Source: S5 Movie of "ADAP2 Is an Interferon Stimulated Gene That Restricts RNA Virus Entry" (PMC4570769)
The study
The authors examine ADAP2, a GTPase-activating protein for the small GTPase Arf6 that binds phosphoinositides. They express tagged ADAP2 in cultured human cells, follow where it sits and moves, and test whether it affects infection by several RNA viruses. No virus is mentioned for this movie.

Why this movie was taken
It is part of a set pairing ADAP2 with markers of different membrane compartments. U2OS cells were transfected with wild-type GFP-Rab8a (green) and DsRed-ADAP2 (red). Rab8a is a GTPase known from earlier work at membrane ruffles, macropinosomes and tubular recycling endosomes. Three panels show the same field: merged (left), GFP-Rab8a (middle), DsRed-ADAP2 (right). Imaging began about 48 h after transfection, one image every 10 min, on an inverted microscope in a 37°C, CO2-controlled incubator. The file repeats frames (about 84 distinct). No clock or scale bar is visible in the frames supplied, and the exact duration is not stated.

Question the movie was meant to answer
Where are ADAP2 and wild-type Rab8a in living cells over time, and to what extent, if at all, do their signals coincide?

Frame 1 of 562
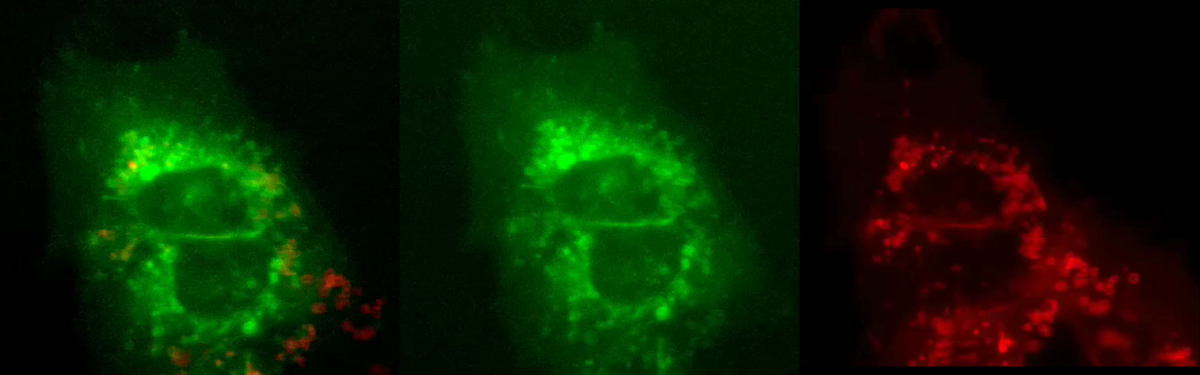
These U2OS cells are making two tagged proteins that cycle between cytosol and membrane. Rab8a, when GTP-bound, recruits effectors that drive tubule formation, recycling and ruffle-associated traffic. ADAP2 binds phosphoinositides and speeds GTP hydrolysis on Arf6, a GTPase that in other work controls ruffling, macropinocytosis and endocytic recycling. The two could therefore meet on shared membranes, and the movie asks whether they do, and for how long. With one image every 10 min, it can follow compartments as they grow, gather or disappear, but not single fast vesicle movements.

At the start, Rab8a sits mostly on crowded vesicles around two nuclei, densest beside the upper one, with a diffuse cytosolic pool reaching the thin periphery. ADAP2 also marks perinuclear vesicles, plus swollen, partly ring-like ones to the lower right, where Rab8a is weak; the rings suggest ADAP2 on the limiting membrane of vacuoles, possibly macropinosomes or late endosomes. Diffuse ADAP2 fills that area strongly while diffuse Rab8a is faint, so these vesicles probably belong to a neighbour expressing little Rab8a, and their lack of it is not evidence of sorting. Both proteins mark a straight line between the nuclei. It spans only the nuclei and stops short of the cell margins, so it is probably cytoplasm squeezed between two nuclei of one binucleate cell, where both proteins would coincide without sharing a membrane; apposed membranes of two cells are less likely. Elsewhere overlap looks partial, and in such thick, crowded regions neighbouring vesicles can appear to coincide.

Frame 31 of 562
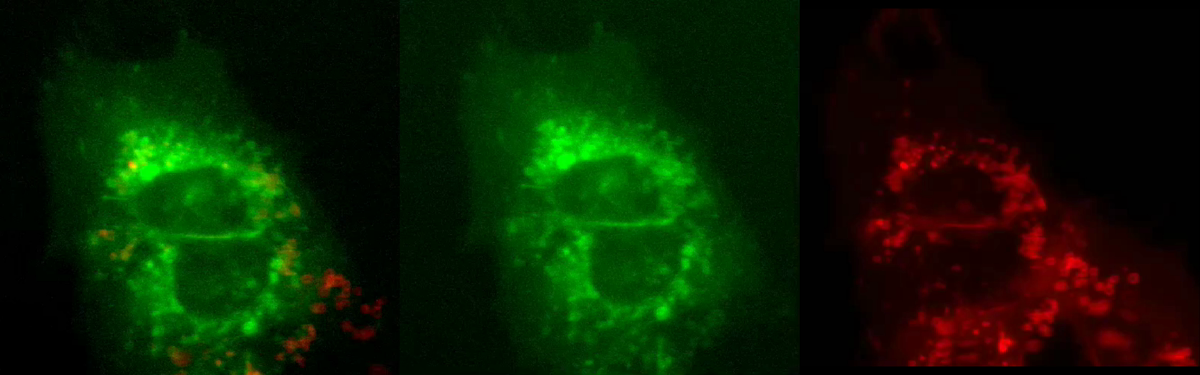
Neither protein visibly redistributes over this interval. Individual Rab8a vesicles, the ADAP2 rings and the shared line between the two nuclei all keep their shape, place and brightness. In living cells, endosomes usually shift noticeably within 10 min, so a match this exact suggests that the file is still repeating the first image. The stillness is therefore not evidence that these compartments are stable, or that the partial overlap lasts.

The unchanged view does show a short, thin Rab8a-positive process at the edge of the cluster beside the upper nucleus. It could be a recycling tubule of the kind Rab8a marks in other work, and ADAP2 has no clear counterpart there. ADAP2 also forms a faint arch around the dark, apparently cell-free notch at the upper margin. Most of the arch lies beyond the Rab8a panel's field; where its lower arms can be compared, Rab8a is not enriched. That may be plasma membrane or a ruffle, but only later movement could tell.

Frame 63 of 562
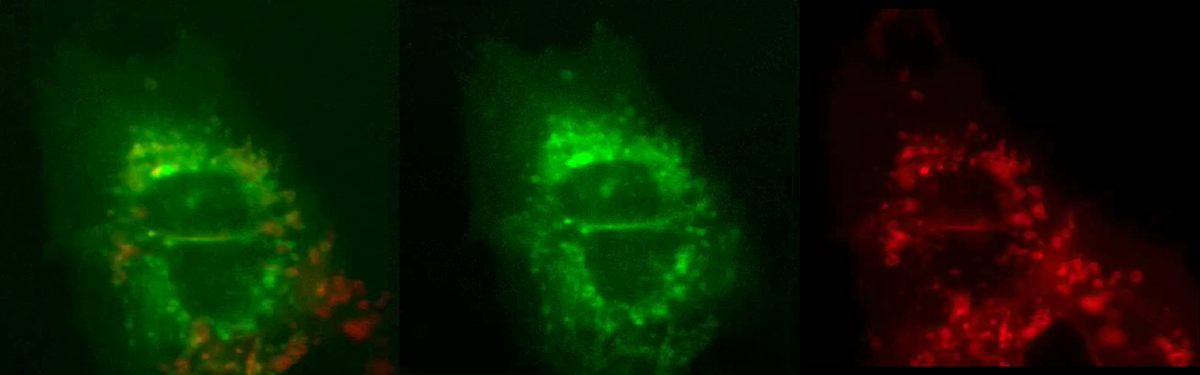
The endosomal system has now rearranged: in one step, Rab8a and ADAP2 vesicles shift around the upper nucleus, and nothing changes after it, so this probably represents one 10-min interval followed by repeats. That supports the earlier view that the stillness was artificial. Rab8a concentrates in a bright patch against the upper nucleus, with an ADAP2 spot at its edge. In the thin upper cytoplasm, a Rab8a vesicle appears almost on top of one ADAP2 spot, probably a shared endosome or macropinosome, while a second ADAP2 spot at the edge of the notch has little Rab8a. The merge shows more overlap around the nucleus, but its contrast also changed, so this is not yet evidence of recruitment. The swollen ADAP2 vesicles at lower right still carry little Rab8a. The doubly labelled line still spans only the nuclei, as squeezed cytoplasm would.

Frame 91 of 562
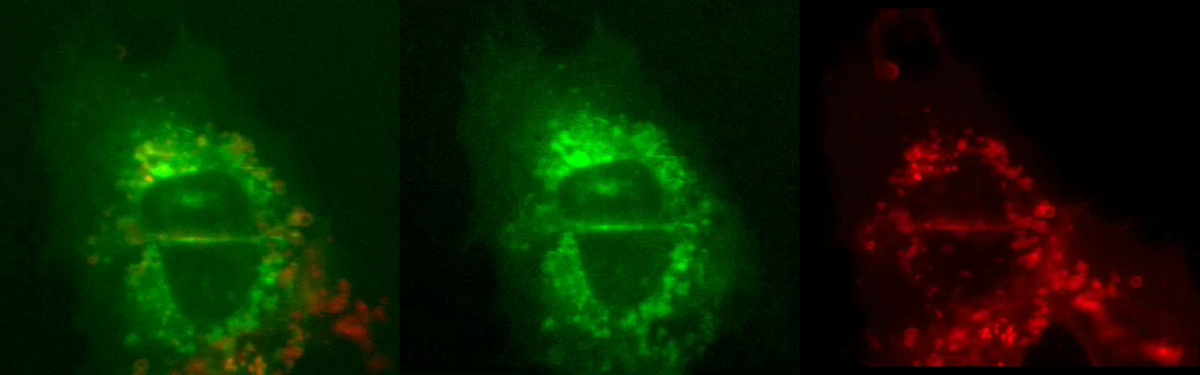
The cell has remodelled its membranes in another single step, probably one 10-min interval, and nothing moves afterwards. At the upper notch, one arm of ADAP2's arch, already present from the start, now reaches down to the cell margin and ends in a brighter, hooked or ring-like body. The body is what is new; the rest of the arch has kept its shape. This suggests active plasma membrane at the arm's tip, perhaps folding toward a macropinosome, and binding to phosphoinositides could concentrate ADAP2 there. Closure and uptake are not seen, and Rab8a shows no matching enrichment. The nearby Rab8a vesicle and ADAP2 spots have gone from the thin cytoplasm, but at this interval their fate cannot be traced.

Deeper in, ADAP2 outlines a clear ring at one end of the line between the nuclei. The merge shows some Rab8a around it, so the two may share a vacuole membrane, though neighbouring Rab8a vesicles could explain this. Rab8a stays densest beside the upper nucleus, only partly overlapping ADAP2. The line itself persists, with both proteins spanning more of its length, so it outlasts the vesicles' rearrangement, consistent with a lasting gap between the nuclei.

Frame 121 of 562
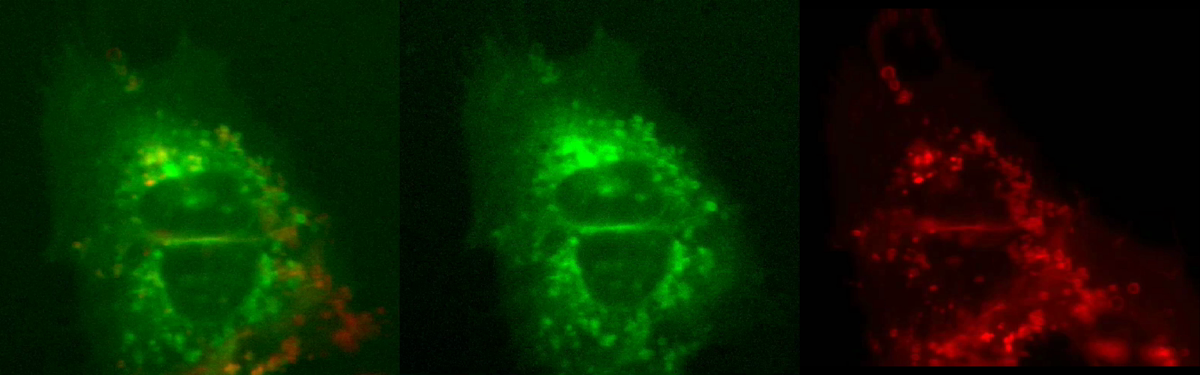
The cell has probably turned its active upper margin into a site of uptake. Where ADAP2 followed a curved edge ending in one hooked body, it now outlines a short chain of ring-like bodies leading inward. Rab8a vesicles have appeared there too, and the merge shows overlap mainly in the inner bodies, while the outermost looks dominated by ADAP2. This favours new macropinosomes that carry ADAP2 early and acquire Rab8a as they move in, but that order is a guess: closure fell between images, and separate Rab8a vesicles may simply have arrived beside them.

Deeper in, ADAP2 gathers into fewer, brighter bodies within the Rab8a-rich patch above the upper nucleus, where overlap is strongest. The clear ring at the end of the internuclear line has gone, so that compartment moved, fused or collapsed, and ADAP2 vesicles now crowd along that flank with less Rab8a. ADAP2-containing cytoplasm also spreads into the dark gap at the lower margin. All this again occurs in one step, followed by repeats.

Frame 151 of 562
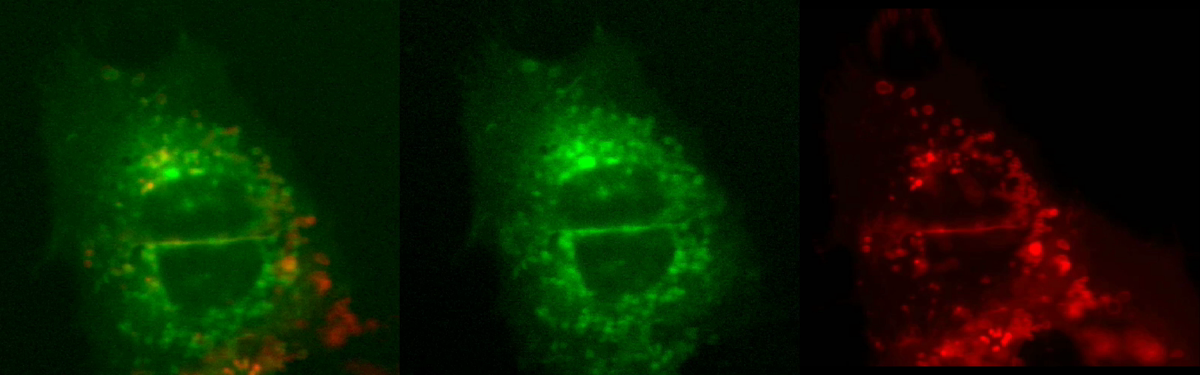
The uptake route from the upper margin now looks more convincing. ADAP2 rings that were packed in a short chain are spread out from the notch toward the upper nucleus, as expected if macropinosomes form at the edge and travel inward. Rab8a now labels the outermost swollen body as well, where ADAP2 dominated before, and most of the rings behind it also have a Rab8a counterpart. This thin cytoplasm is uncrowded, so much of the match is probably real. It fits Rab8a joining ADAP2-positive macropinosomes, but after 10 min without images they could equally be new compartments. The cell edge beside them has become a broader concave arc, so membrane there probably retracted or was internalised.

Around the upper nucleus, the Rab8a patch shrinks to a compact core and separate vesicles, some ring-like, stand out. ADAP2 still overlaps it only partly. A focus shift could contribute. Along the lower nucleus's flank, ADAP2 gathers into larger, brighter bodies with less Rab8a, suggesting clustering or fusion. The lower dark gap has widened again, so ADAP2-containing cytoplasm's advance there was transient. Again, one step accounts for everything.

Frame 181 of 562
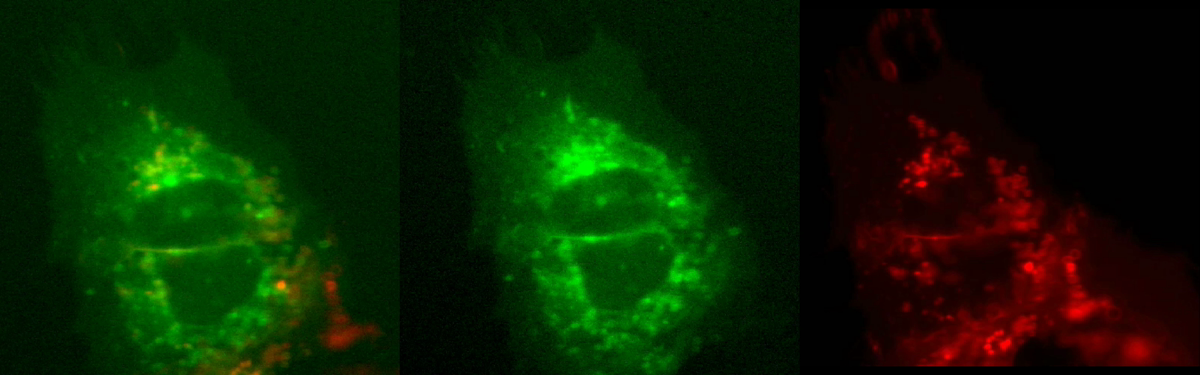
The uptake route has emptied toward the cell centre and begun again at the edge. The ADAP2 rings strung from the upper notch have left the thin cytoplasm, and ADAP2 vesicles now cluster above the upper nucleus. This fits macropinosomes moving inward, perhaps along microtubules, but rupture, recycling or loss of ADAP2 could also clear the rings between images. One arm of ADAP2's arch again reaches the cell margin and ends in a new elongated, ring-like body, over which Rab8a shows only a faint outline. So this spot probably keeps forming compartments, though closure is not seen.

Rab8a spreads from its compact core into a broader, brighter perinuclear patch with a short process pointing toward the notch. ADAP2 bodies lie along that process and within the patch, so local overlap rises. They may share a recycling compartment, although crowding and a possible focus shift could exaggerate this. At lower right, most ADAP2 bodies still carry little Rab8a.

The line between the nuclei bows, its bright part shortens in both channels, and the lower nucleus's corner rounds off. This further favours squeezed cytoplasm over fixed membrane. Repeats follow this single step.

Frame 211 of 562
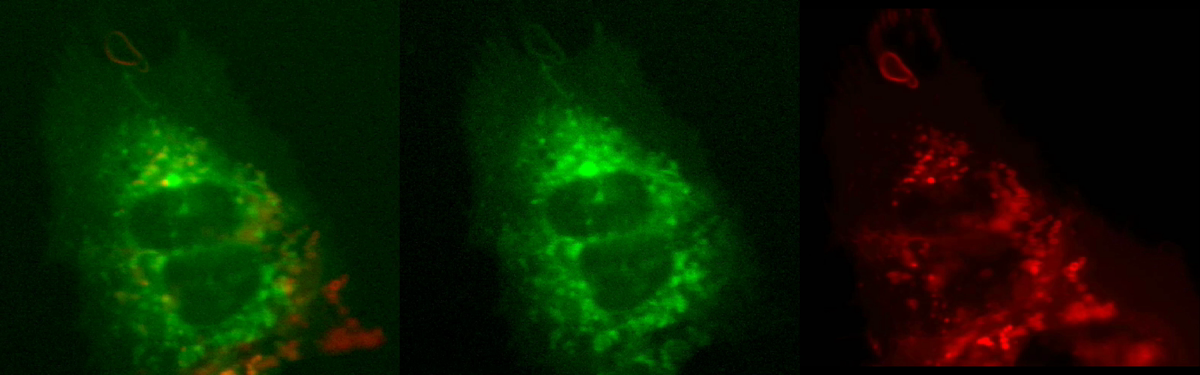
ADAP2 and Rab8a now appear together on one large compartment at the upper notch. ADAP2 strongly outlines a loop where its arch had ended in a smaller elongated body, and Rab8a traces a fainter matching loop. The loop lies at the cell margin, away from the perinuclear crowd, so this is the best evidence yet for a shared membrane. It is probably a new macropinosome, though a ruffle or cup still open to the outside could look the same.

A thin Rab8a process runs from beside the loop toward the cell centre with little matching ADAP2. It may be a recycling tubule that sorts Rab8a away from ADAP2. In macrophages, Rab8a also labels unclosed cups and tubules extending from them toward the nucleus (PMC8203412), so it could instead carry membrane inward; its attachment here is unresolved.

Deeper in, Rab8a keeps a compact bright core while the vesicles around it spread out, and ADAP2 bodies there are smaller and only partly overlap it. The sharp internuclear line gives way to a broader, diffuse band between rounder nuclei, further favouring squeezed cytoplasm, though focus may contribute. All this falls within one step between images, so the loop's closure was not captured.

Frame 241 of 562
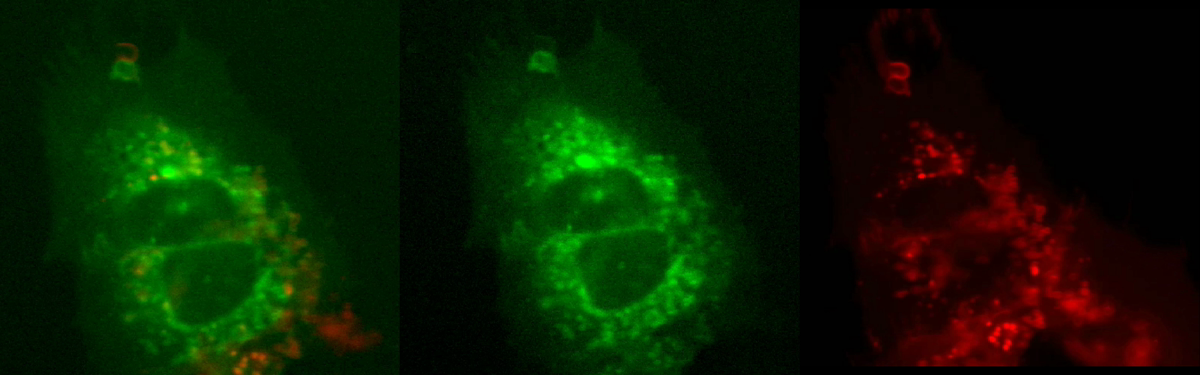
The upper notch now holds two adjoining compartments with different coats in place of the single loop. ADAP2 outlines both but is stronger on the outer, edge-facing ring, where Rab8a is faint; Rab8a is strong on the inner, boxier one. This gradient supports the earlier guess that macropinosomes carry ADAP2 first and gain Rab8a as they mature, probably with a period of shared coat. They could instead be two halves of the collapsing loop, or separate uptake events. The thin Rab8a process has gone, so it was transient.

Deeper in, Rab8a keeps its compact core while ADAP2 beads lie mostly beside it, so overlap stays partial. Lower right, separate ADAP2 bodies give way to a blurred, Rab8a-poor mass. Rab8a's internuclear line is sharp again, so its earlier broadening was probably focus. All of this falls within one step between images, probably 10 min.

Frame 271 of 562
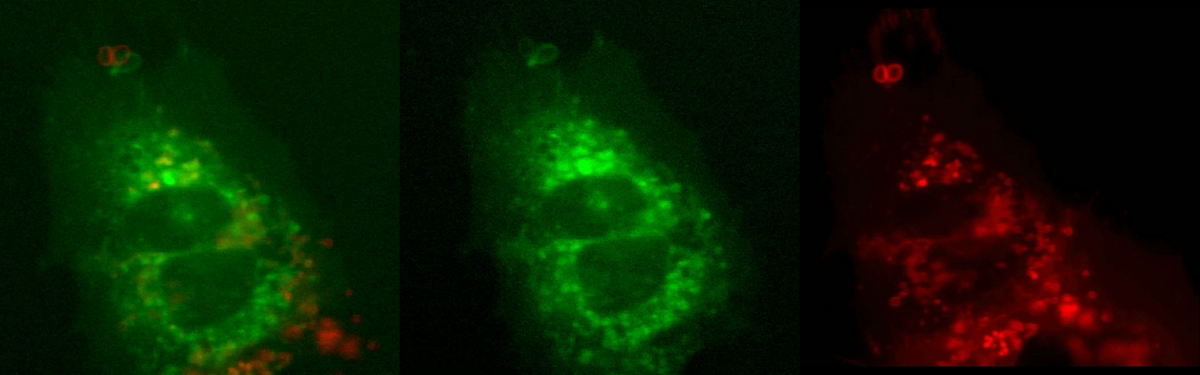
The cell again has a pair of uptake-like compartments at its upper notch, and ADAP2 and Rab8a no longer line up on them. ADAP2 outlines two touching, nearly round rings. Rab8a also marks two loops: a faint one over the outer ring and a brighter, tapering one beside the inner ring, displaced by about half a ring's width, with a bright spot where the loops meet. The proteins match elsewhere in the cell, so the panels are not misaligned. The same two-part layout in both suggests one pair of compartments that moved or changed shape between exposures, if the channels were taken in turn. Sorting onto neighbouring compartments is possible but less likely. As in the last image, ADAP2 is strong on the outer compartment and Rab8a on the inner. Whether these are the earlier pair reshaped or new ones is unresolved. A thin Rab8a process again leads inward nearby.

Deeper in, Rab8a's core broadens into a cluster of bright bodies above the upper nucleus, and several ADAP2 bodies overlap it, so overlap depends on location. At lower right, ADAP2's blurred mass resolves into separate, Rab8a-poor bodies with small outliers, suggesting that focus contributed to its earlier merging.

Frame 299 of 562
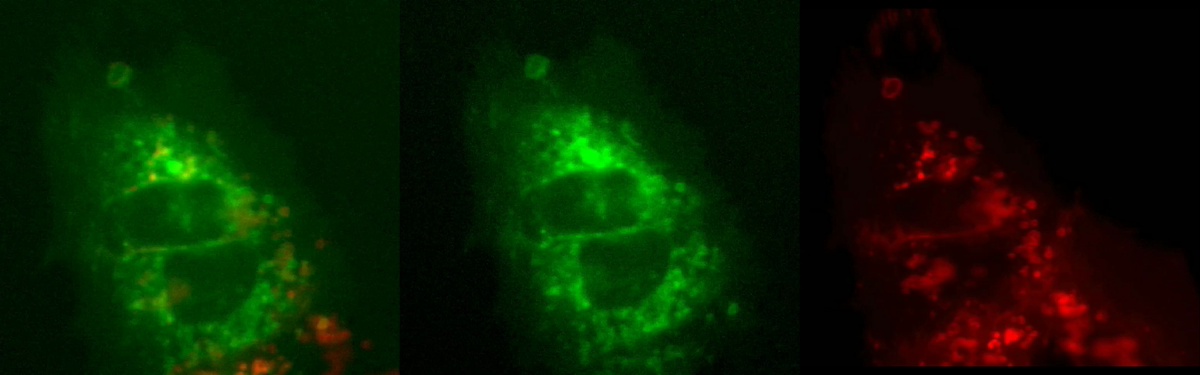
The uptake-like structures at the upper notch have resolved into one small, boxy compartment carrying both proteins. Rab8a appears across its interior, perhaps membrane above and below the focal plane, while ADAP2 forms a rim about half as bright as on the earlier rings. In the merge the two coincide, which further favours movement between exposures over sorting as the cause of the last offset. Rab8a here is about as bright as on the earlier inner loop, so what changed is mainly loss of ADAP2, as expected if it leaves a maturing macropinosome that keeps Rab8a. But the rings may have fused, one may have been lost, or this compartment may be new. A thin Rab8a process again leads inward nearby, possibly a recycling tubule.

Above the upper nucleus, Rab8a condenses into a brighter core with a fine tubule-like process to one side; ADAP2 bodies still overlap only parts. At lower right, a Rab8a vesicle now overlaps the mostly Rab8a-poor ADAP2 mass, so these bodies are not all excluded from Rab8a traffic. Both proteins sharply mark the internuclear line, as expected of persistent squeezed cytoplasm.

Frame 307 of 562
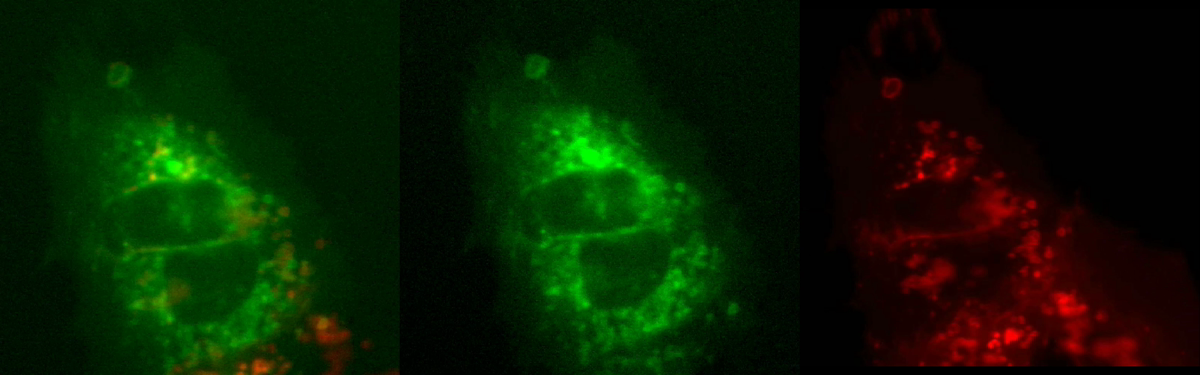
Neither protein redistributes here. The boxy Rab8a- and ADAP2-positive compartment at the upper notch, the thin Rab8a process beside it and every ADAP2 body around the nuclei keep the same shape and place. Living endosomes would hardly hold so still for 10 min, so this is one image repeated. It adds no evidence that the shared coat lasts, or that the process is a stable tubule.

The unchanged view does support one reading: ADAP2's internuclear line broadens into diffuse signal at one end and forks at the other, as expected of squeezed cytoplasm continuous with the cytoplasm around both nuclei.

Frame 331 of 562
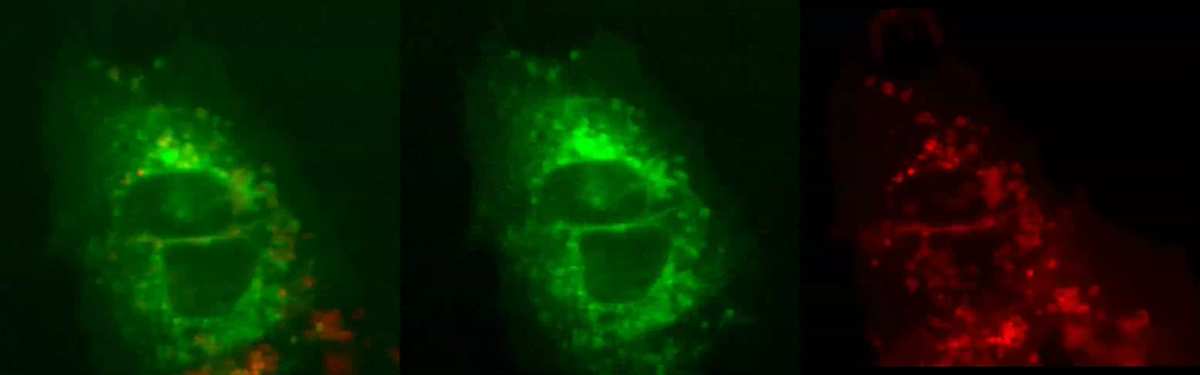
The large shared compartment at the upper notch has given way to a scatter of small vesicles. Where one boxy body carried both proteins, ADAP2 now marks three spots in a short row leading inward, and Rab8a marks a similar row plus an extra vesicle to one side with no clear ADAP2 counterpart. The merge shows overlap most clearly on one of them. A macropinosome that shrinks and breaks up, with Rab8a helping membrane recycle, could leave such a set, but it could equally have moved inward while new vesicles formed. The thin Rab8a process nearby has gone, so it too was transient.

ADAP2 still faintly arches around the notch in the same shape and place as before. Its lower arms, the only part within the Rab8a field, carry little Rab8a. A form this fixed favours a stable edge or adhesion over an active ruffle.

Above the upper nucleus, Rab8a keeps its dense core while ADAP2 beads overlap only part of it. The internuclear line grows a curved tail between reshaped nuclei, as squeezed cytoplasm would.

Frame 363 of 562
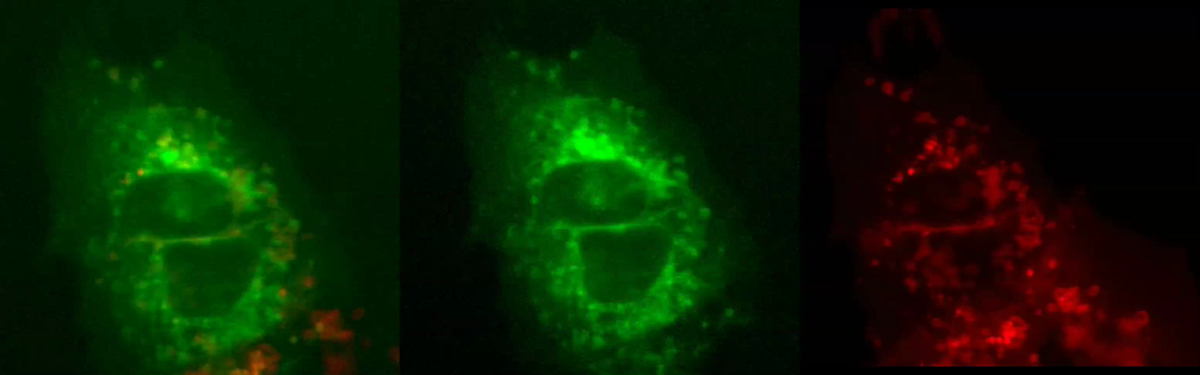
Neither protein redistributes here. Every Rab8a vesicle, ADAP2 body and the internuclear line keeps its place and shape, so this is most likely one image held again. It says nothing about how long the small vesicles at the upper notch keep their coats.

The still view does sharpen where the proteins meet. The ADAP2 panel shows a slightly wider field than the other two. Once that is allowed for, all three ADAP2 spots near the notch fall on three of the four Rab8a vesicles, leaving one Rab8a vesicle without ADAP2. The merge shows balanced overlap on only one, so the vesicles probably carry the two coats in different proportions. That fits related endosomes at different stages, or uneven sorting as a macropinosome breaks up.

